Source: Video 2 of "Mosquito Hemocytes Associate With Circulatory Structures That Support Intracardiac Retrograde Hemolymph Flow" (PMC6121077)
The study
The authors examine hemocytes (insect blood cells) in adult female Anopheles gambiae mosquitoes, at two parts of the dorsal vessel used when the heart pumps toward the rear (retrograde). The adult heart periodically alternates between pumping toward the head and toward the rear.

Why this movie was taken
It is live imaging of the 8th abdominal segment, where the posterior openings of the heart lie. A live, restrained mosquito is viewed dorsal side up through the intact abdominal cuticle on a compound fluorescence microscope at 100X, under low-level illumination. Hemocytes are labelled with injected CM-DiI (red); the heart itself is not separately labelled in red. After an opening title card there is a single panel. The card says real-time; no clock or scale bar is visible in the frames supplied. Whether this mosquito was naïve, injured or infected is not stated, nor is the orientation in the frame. The small yellow mark at the left is not explained.

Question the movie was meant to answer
How do hemocytes behave around the posterior end of the heart over time, and do they move or stay in place?

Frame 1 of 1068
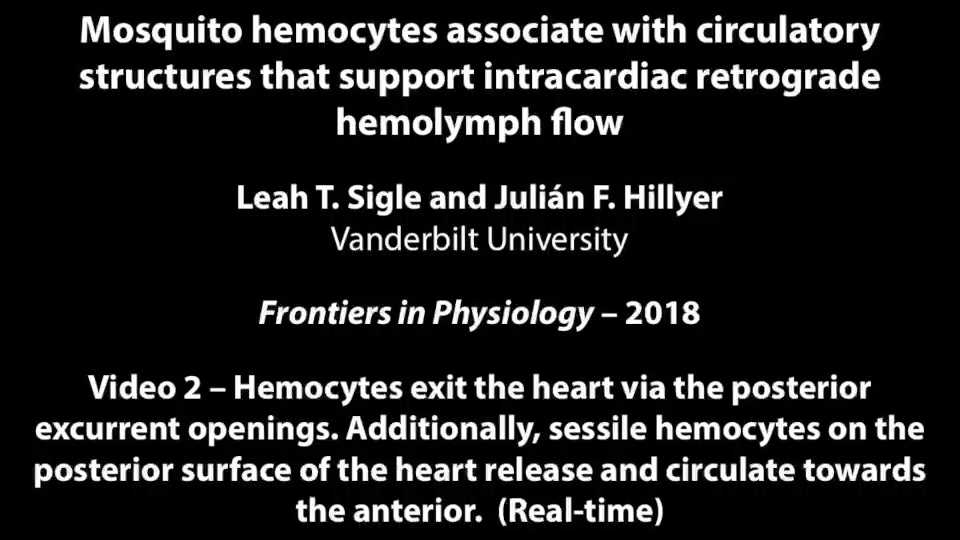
A mosquito's circulation is open. Its pump is the dorsal vessel, a muscular tube under the back made up of an abdominal heart and a thoracic aorta, which pushes hemolymph through the body cavity. In mosquitoes, contraction waves are known to reverse periodically. When the heart pumps toward the head, hemolymph enters through paired abdominal ostia and leaves at the head. When it pumps rearward, hemolymph enters near the thorax-abdomen junction and leaves through the posterior excurrent openings in the eighth segment. Hemocytes, the immune cells that engulf and help kill pathogens, either drift in this flow or sit attached to tissues. Attached cells where flow is concentrated would probably meet many circulating microbes; infection is known to draw hemocytes to the abdominal ostia.

The experiment asks whether hemocytes at this rear outlet pass through, stay fixed, or switch between the two. CM-DiI marks the hemocytes and not the heart wall, so pumping direction will have to be inferred largely from how cells move.

No tissue is visible yet, only the title card, so the state of the heart and its hemocytes is unknown. The card says that cells exit through the openings and that sessile cells release and travel anteriorly; those are the authors' conclusions, to be tested against the coming frames.

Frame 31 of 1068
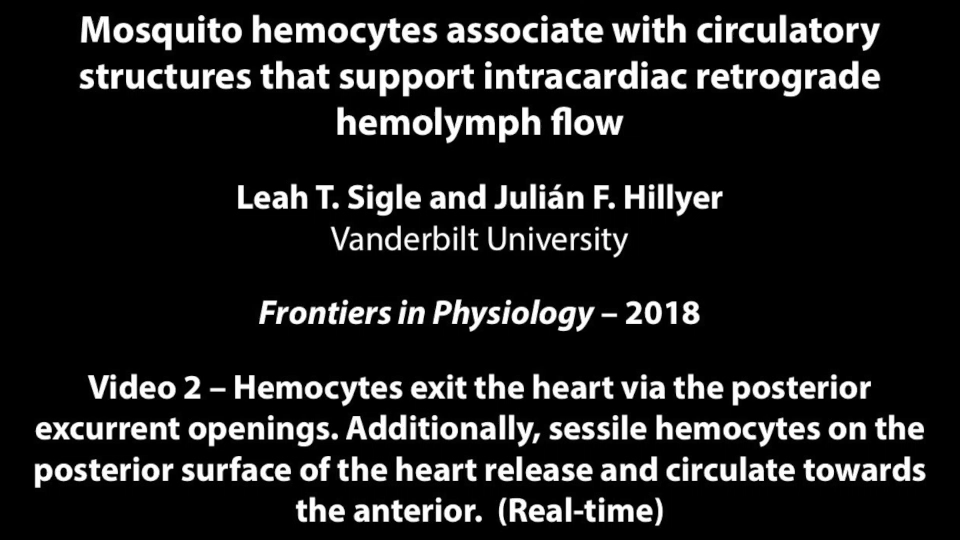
The heart and its hemocytes are still out of view, because the title card runs unchanged through this interval. Nothing can yet be said about which way this heart is pumping, how many hemocytes sit at its posterior openings, or whether any are moving.

The card's two claims would need different evidence once tissue appears. A hemocyte leaving through an excurrent opening should come rearward along the midline inside the heart, then turn out into the body cavity at the eighth segment. A sessile hemocyte that releases should first hold its place, moving only with the beating wall, and then leave its site and travel toward the head. A cell that merely rocks with each contraction would support neither claim.

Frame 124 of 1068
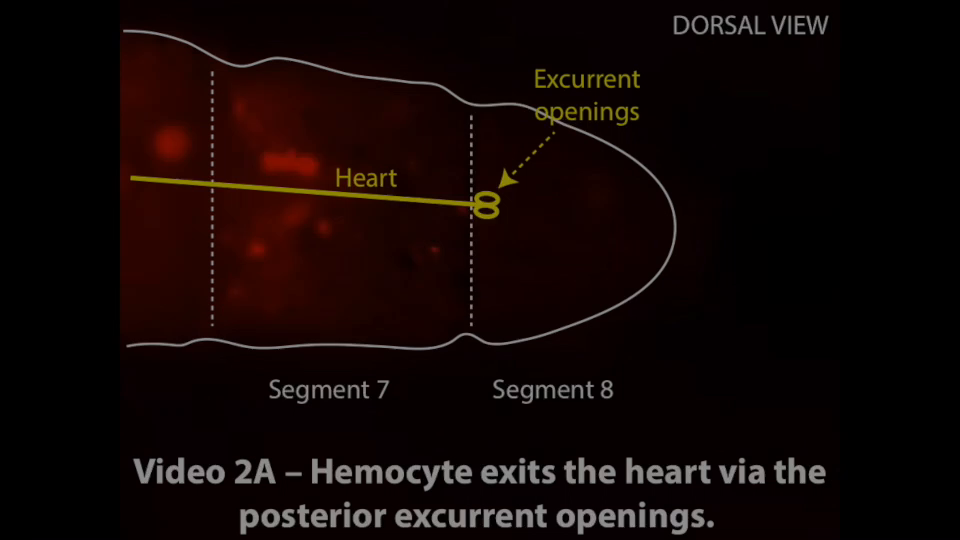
The posterior abdomen is now visible, and the labels set its anatomy: the heart runs along the midline through segment 7 and ends just inside segment 8 at a pair of excurrent openings, with the head to the left. Hemolymph pumped rearward would reach a dead end here without those outlets, so any hemocyte carried in it should emerge at this point.

CM-DiI signal lies mostly in segment 7, beside the drawn heart: an elongated patch on one side, probably several clustered hemocytes, and smaller spots on the other. A larger, blurred spot lies in the segment ahead, perhaps a cell or cluster out of focus. Segment 8 shows almost no distinct signal, and none stands out at the openings, although the image is dimmed and the drawing could hide a cell.

One tissue view cannot separate attached from drifting hemocytes or reveal pumping direction. The exit announced by the caption has not yet been shown.

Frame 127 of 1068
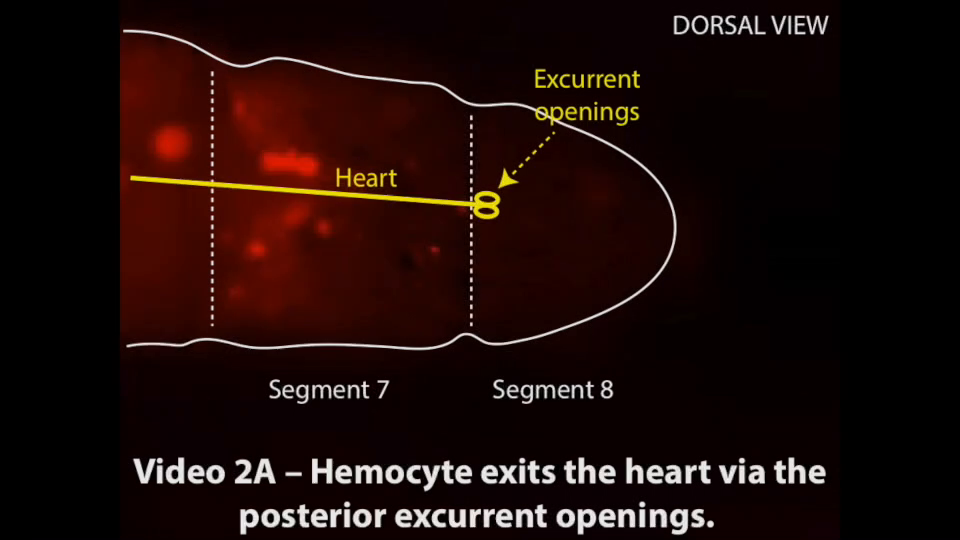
The hemocytes did not visibly change. Every CM-DiI-labelled spot in segment 7, and the blurred one ahead of it, keeps its place and shape. All of them brighten together with the drawn labels, so this is the view fading in, not dye uptake or cells arriving.

Staying put over three frames does not show that these cells are attached. The interval is probably shorter than one heartbeat, and the annotated view may be a held still, so even a drifting cell could look fixed.

At this fuller brightness, segment 8 still has no distinct hemocyte beside the excurrent openings, which makes the earlier dimming a less likely reason for its emptiness. A cell beneath the drawn symbols, out of focus or unlabelled could still be missed. If few cells rest here, one leaving the heart should be easy to pick out as a new signal at the openings.

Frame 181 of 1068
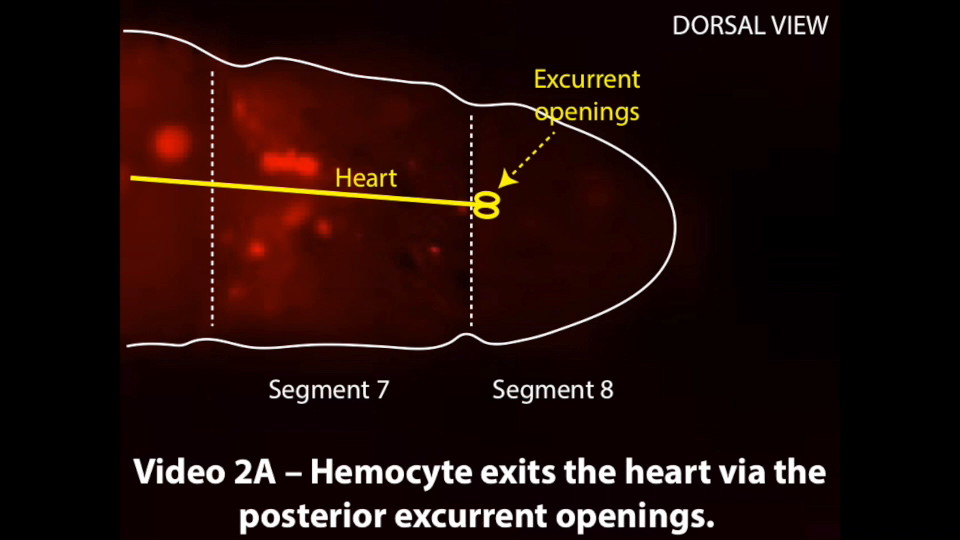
The hemocytes show no movement: every CM-DiI-labelled spot in segment 7, and the blurred one ahead of it, keeps its place, shape and focus, and segment 8 gains no distinct cell at the excurrent openings.

This stillness is probably not physiological. In other work, the mosquito heart contracts roughly once or twice a second. At ordinary video rates, these 54 frames would last about two seconds, long enough for several beats. A beating heart should tug at least slightly on cells attached to it or nearby, yet even the cluster drawn beside the heart does not rock. The annotated view is therefore most likely a held still, as the earlier note suspected, rather than a pause in pumping, although a stopped heart would look the same.

The immobility therefore cannot count as evidence that these hemocytes are sessile, and pumping direction and the captioned exit remain untested.

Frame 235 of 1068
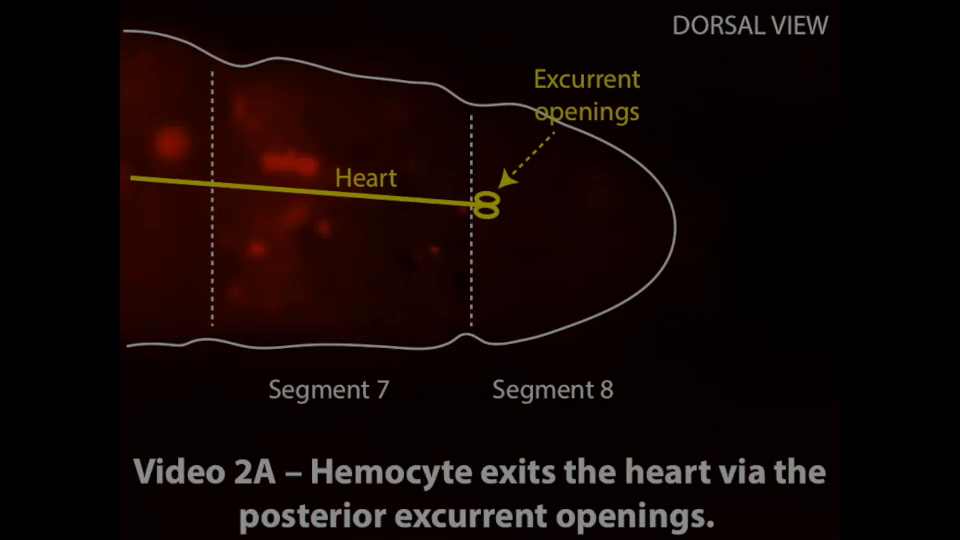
The hemocytes again did nothing visible. Each CM-DiI-labelled spot in segment 7, and the blurred one ahead of it, keeps its position and outline while dimming in step with the drawn labels. The loss of signal is therefore the view fading out, not bleaching, dye loss or cells leaving. No hemocyte appears at the excurrent openings, so the captioned exit is still unseen.

The complete lack of rocking, now over more than 100 frames, strengthens the reading that this is a held still, so it says nothing about heartbeat or attachment. Its value is as a map of where labelled cells lay at one moment. If live footage of this same animal follows, signals that stay at these sites through repeated beats would probably be sessile hemocytes, while one moving rearward along the midline and emerging in segment 8 would support outflow during retrograde pumping.

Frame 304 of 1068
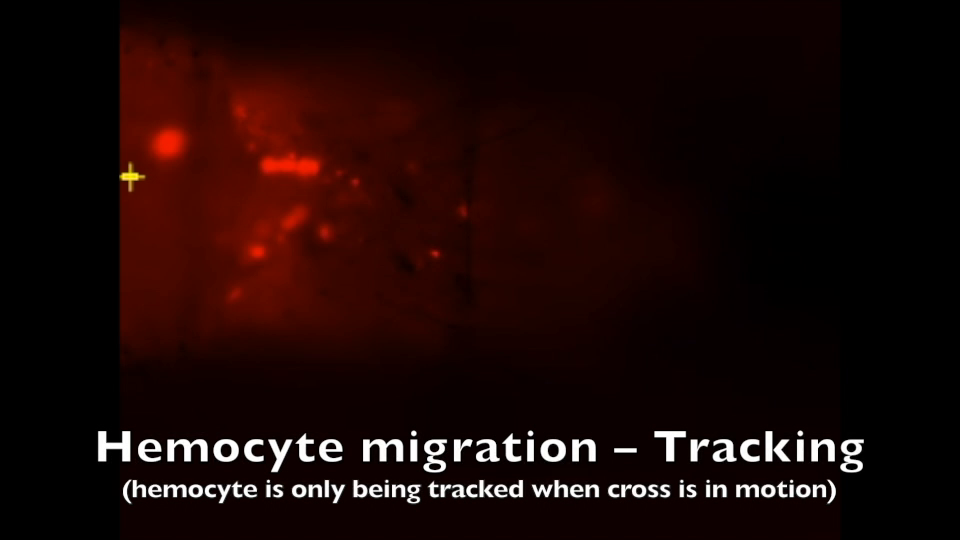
A hemocyte is probably carried rearward through the heart and flushed out near its end during the first live pass. Labelled cells hold still until about frame 265. At 267 a faint streak of CM-DiI signal lies along the course of the heart through segment 7 to just past the segment 7-8 border, as a cell smeared by its own speed would look. By 271 the streak is gone, and a blurred, round signal sits to one side of the midline just ahead of that border, where none lay before. It then stays almost in place while its edge sharpens. In other work, flow inside the mosquito heart exceeds 8 mm per second [PMC2944847], fast enough to cross a segment within one exposure. A brightening of the heart lumen could add to the streak, but would not leave a round cell behind.

The attached cells respond to the same event. The cluster beside the heart shifts sideways, shortens and begins to lengthen again, consistent with heartbeat or flow tugging at held tissue. Their return to the starting arrangement after the fade is a replay, not a recoil.

The authors' cross now waits, stationary, at the head-side end of the visible heart, suggesting entry from there. A small spot at the border near the openings and a faint blur farther back were present from the start, so neither is the exiting cell.

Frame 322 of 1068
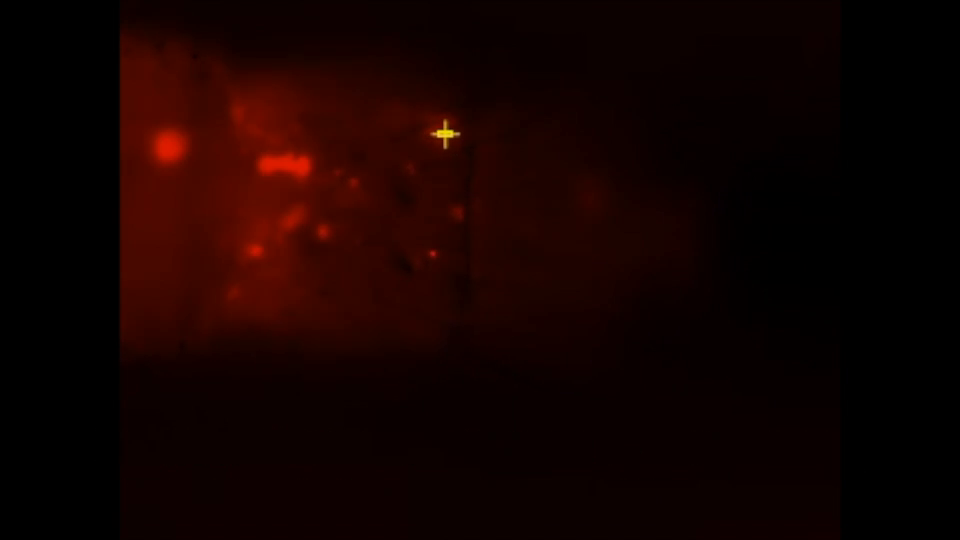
The heart is probably pumping rearward and flushes a hemocyte out near its posterior openings; this is the replay of the exit in the first pass, now with tracking. The authors' cross jumps from the head-side end of the view down the midline nearly to the segment 7-8 border in a single step, then turns sharply to one side. It stops just ahead of the border, where the blurred round cell appeared in the first showing, and that cell's signal brightens around the cross. Tracking and the cell itself therefore agree on where it came out, although the openings cannot be seen and the passage along the heart shows only as a faint streak.

Crawling cells cannot move that fast, so the "migration" must be passive carriage in hemolymph that is forced sideways where the heart ends. The cross then stops, which by the caption means only that tracking has ended. The cell beneath also stays close to that spot, so it has left the fast stream.

Just after the tracked cell turns out, the rear end of the segment 7 cluster draws headward and the cluster shortens and bends, while nearby spots keep their arrangement. This fits sessile hemocytes tugged by a contraction of the heart or abdominal wall while the tracked cell is swept past.

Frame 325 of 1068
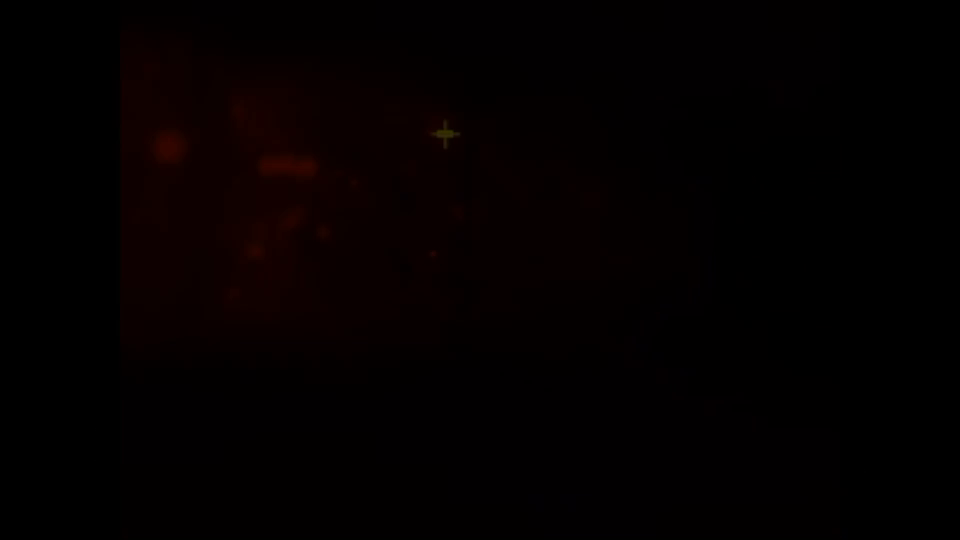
The segment 7 cluster, drawn beside the heart, recovers from the tug seen as the tracked hemocyte turned out. It goes from short and bent back to its former length, its rear end extending while its head-side end hardly moves. The neighbouring spots barely move, so this looks like local stretching of attached cells, or of the tissue under them, rather than a shift of the whole abdomen. Relaxation of the heart wall after a contraction would explain it. The change is small and happens as the picture dims, so it is only modest support for these cells being sessile.

The signal dims everywhere at once, cross included, so this is a fade-out and not cells leaving or dye bleaching. The expelled hemocyte does not drift off: a glow persists around the cross, staying clearly brighter than the tissue next to it as the view darkens, just as the round cell held its place at the end of the first pass. Once outside the heart it has apparently slowed or lodged beside the segment 7-8 border. The clip is too short to tell adhesion from a lull between beats.

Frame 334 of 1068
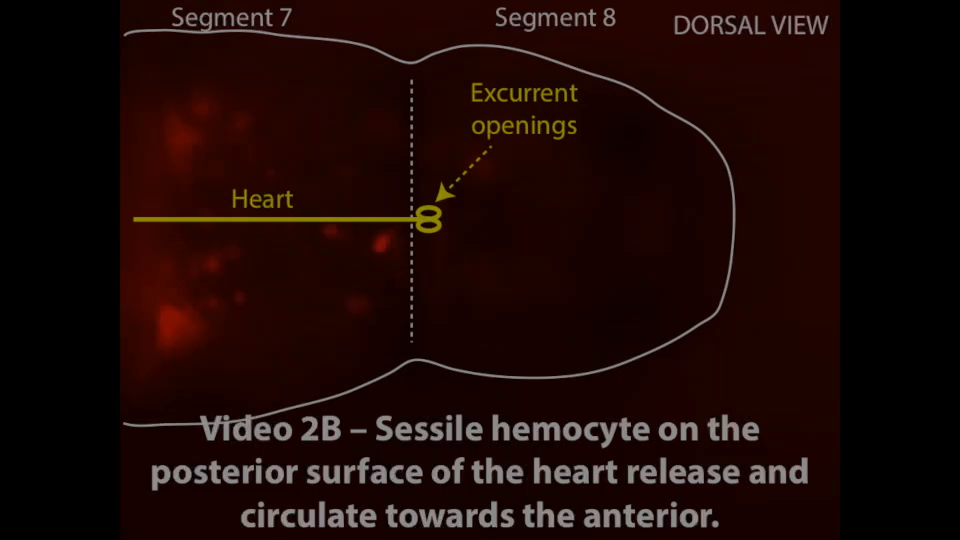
The movie now turns to a second recording, Video 2B, so the new layout is a different view, perhaps a different animal, and not hemocytes that moved. The question here is whether attached hemocytes can re-enter circulation. CM-DiI marks broad, blurred patches on both sides of the heart toward the head end of segment 7, probably hemocyte groups partly out of focus. A compact spot and a fainter one lie close beside the drawn heart, just ahead of the segment 7-8 border. Segment 8 has almost no distinct signal.

The compact spot is a good candidate for the sessile cell in the caption, but one view cannot show that it is attached or on the heart's outer surface. Release would require its grip on the tissue to fail. Headward travel alone would not reveal pumping direction, because rearward pumping could discharge hemolymph that returns headward outside the heart, while headward pumping could carry a cell inside it.

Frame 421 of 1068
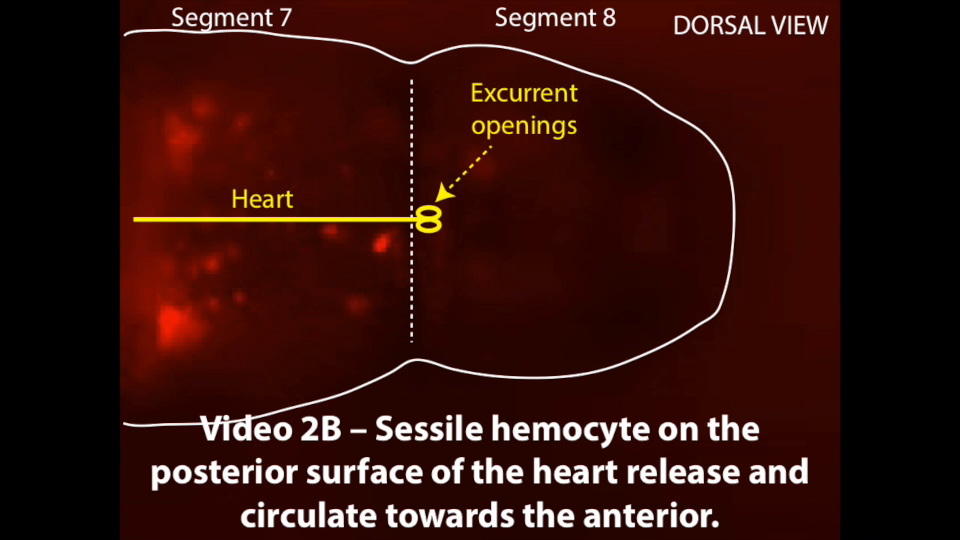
The hemocytes did nothing visible. The compact spot beside the rear end of the heart, its fainter neighbour and the larger groups toward the head all keep their places and outlines, and they brighten only as the view fades in. With 87 frames passing and not even a heartbeat's tug on cells drawn next to the heart, this is most likely another held still, as in the first recording, so it cannot show that any cell is attached or which way the heart is pumping.

At full brightness, segment 8 still holds only faint, diffuse signal, perhaps out-of-focus cells or tissue background, with no distinct hemocyte at the openings. The compact spot therefore remains the easiest candidate to follow. If it is the captioned cell, it should first rock with the beating wall while keeping its place, then leave an empty site behind as it moves headward.

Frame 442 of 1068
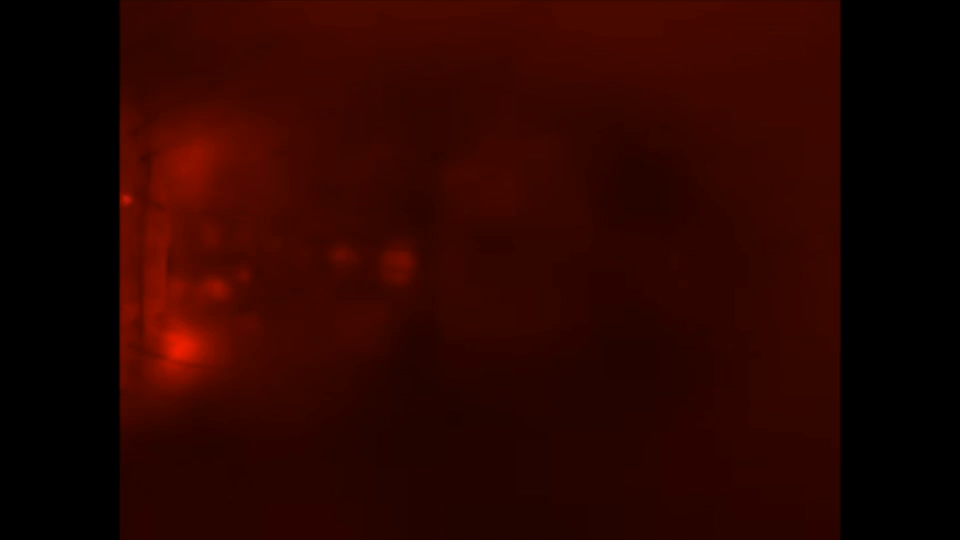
The hemocytes have not been released or carried away. The same CM-DiI-labelled groups toward the head end of segment 7, the pair near the rear of the heart and the smaller spots between them reappear in nearly the same arrangement, so this is probably the same animal at a different moment from the annotated view. The whole pattern has shifted together, sideways and slightly rearward, which fits movement of the abdomen rather than of individual cells. Keeping their relative places modestly supports attachment, since drifting cells would scatter.

The compact candidate now looks broader and softer, while another nearby spot has almost vanished. The dark lines toward the head, probably cuticle folds or edges, are sharp, so focus probably lies nearer the body surface; this broadening need not be cell spreading or detachment. Over the last three frames signals only brighten with the fade-in, so release, heartbeat and pumping direction remain untested.

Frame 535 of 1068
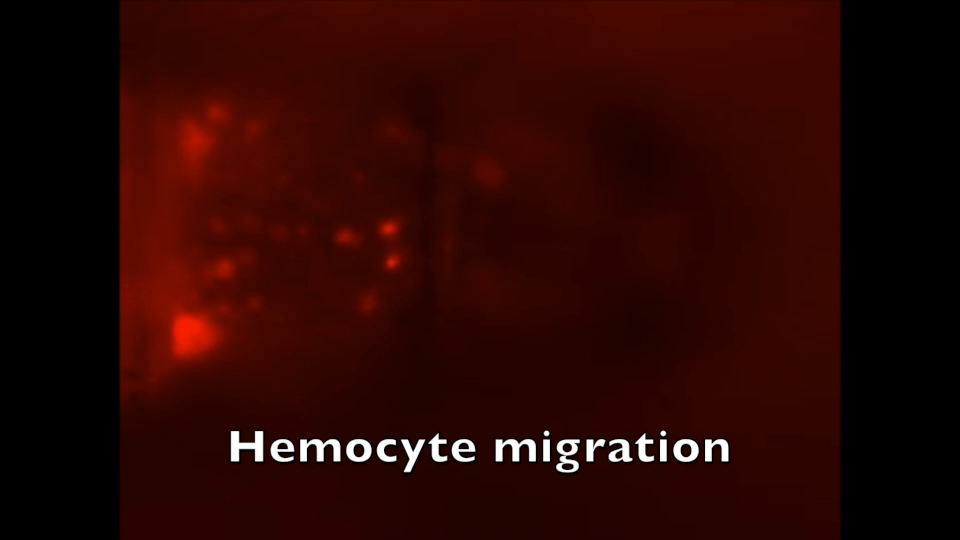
Most labelled hemocytes hold their places, but one near the rear of the heart swings repeatedly, and none is yet released or carried headward despite the migration caption. The groups near the head end of segment 7 keep their arrangement while the spots sharpen at different times and the cuticle folds fade. That fits focus moving deeper, not cells arriving.

The swinging cell first draws sideways and headward until it touches its fainter, nearly fixed neighbour, backs off and returns. It then drops to the other side of the midline, leaving its former place dark. In two views, including the last, signal shows at both places at once. Because the single views before each show the cell at only one of them, this is probably one hemocyte caught at both ends of a fast swing within one exposure, not a pair of cells or a division. A cell tethered to the beating end of the heart, or pulled by pulsed flow, would behave this way. Its neighbour barely moves, so simple movement of all the surrounding tissue does not explain it.

A faint, discrete signal now appears in segment 8, so its earlier emptiness was partly a focus effect, not proof that few cells rest there. Nothing here reveals pumping direction.

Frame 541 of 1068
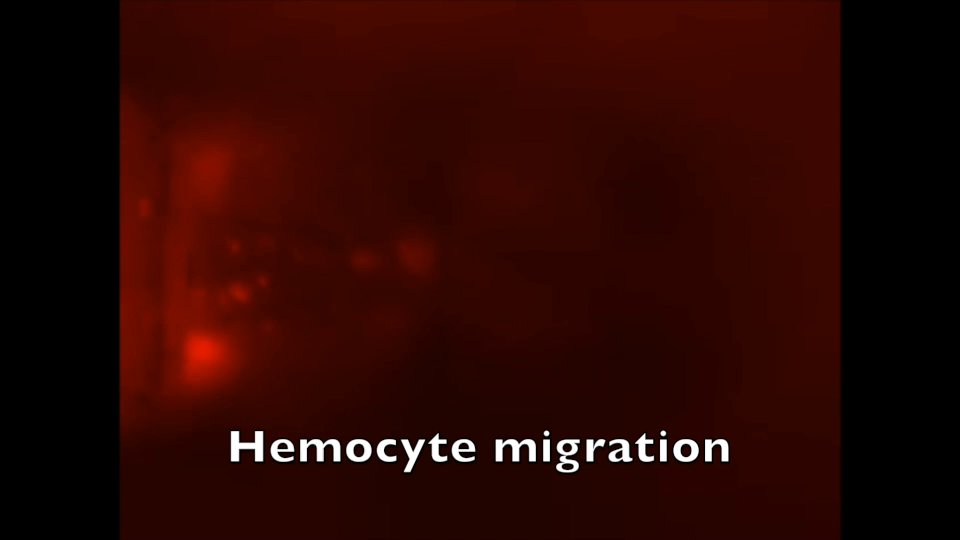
The abdomen lurches, carrying its hemocytes with it: the labelled groups near the head end of segment 7 and the neighbour near the rear of the heart jump rearward and sideways together in a single step, and the cuticle folds toward the head return as focus jumps shallower. The shift is about a cell's width or more and is much larger than the small movements before it. It resembles the opening of this clip, but the arrangement does not match any earlier view closely, so this is probably body movement or an abdominal contraction, not the recording starting again. In other work, the mosquito abdomen contracts in bursts at about two per second [PMC2944847], although one lurch cannot identify that.

Cells that travel together with the tissue through such a jolt and keep their spacing are probably attached. The swinging hemocyte also stays with the tissue: its double image becomes one broad blur close behind the same neighbour, so the lurch has not shaken it loose.

The spot beside it has faded and the discrete signal in segment 8 is lost. Since some cells nearer the head end still show detail while those at the rear blur, these losses reflect focus, not detachment or release. Headward travel and pumping direction remain untested.

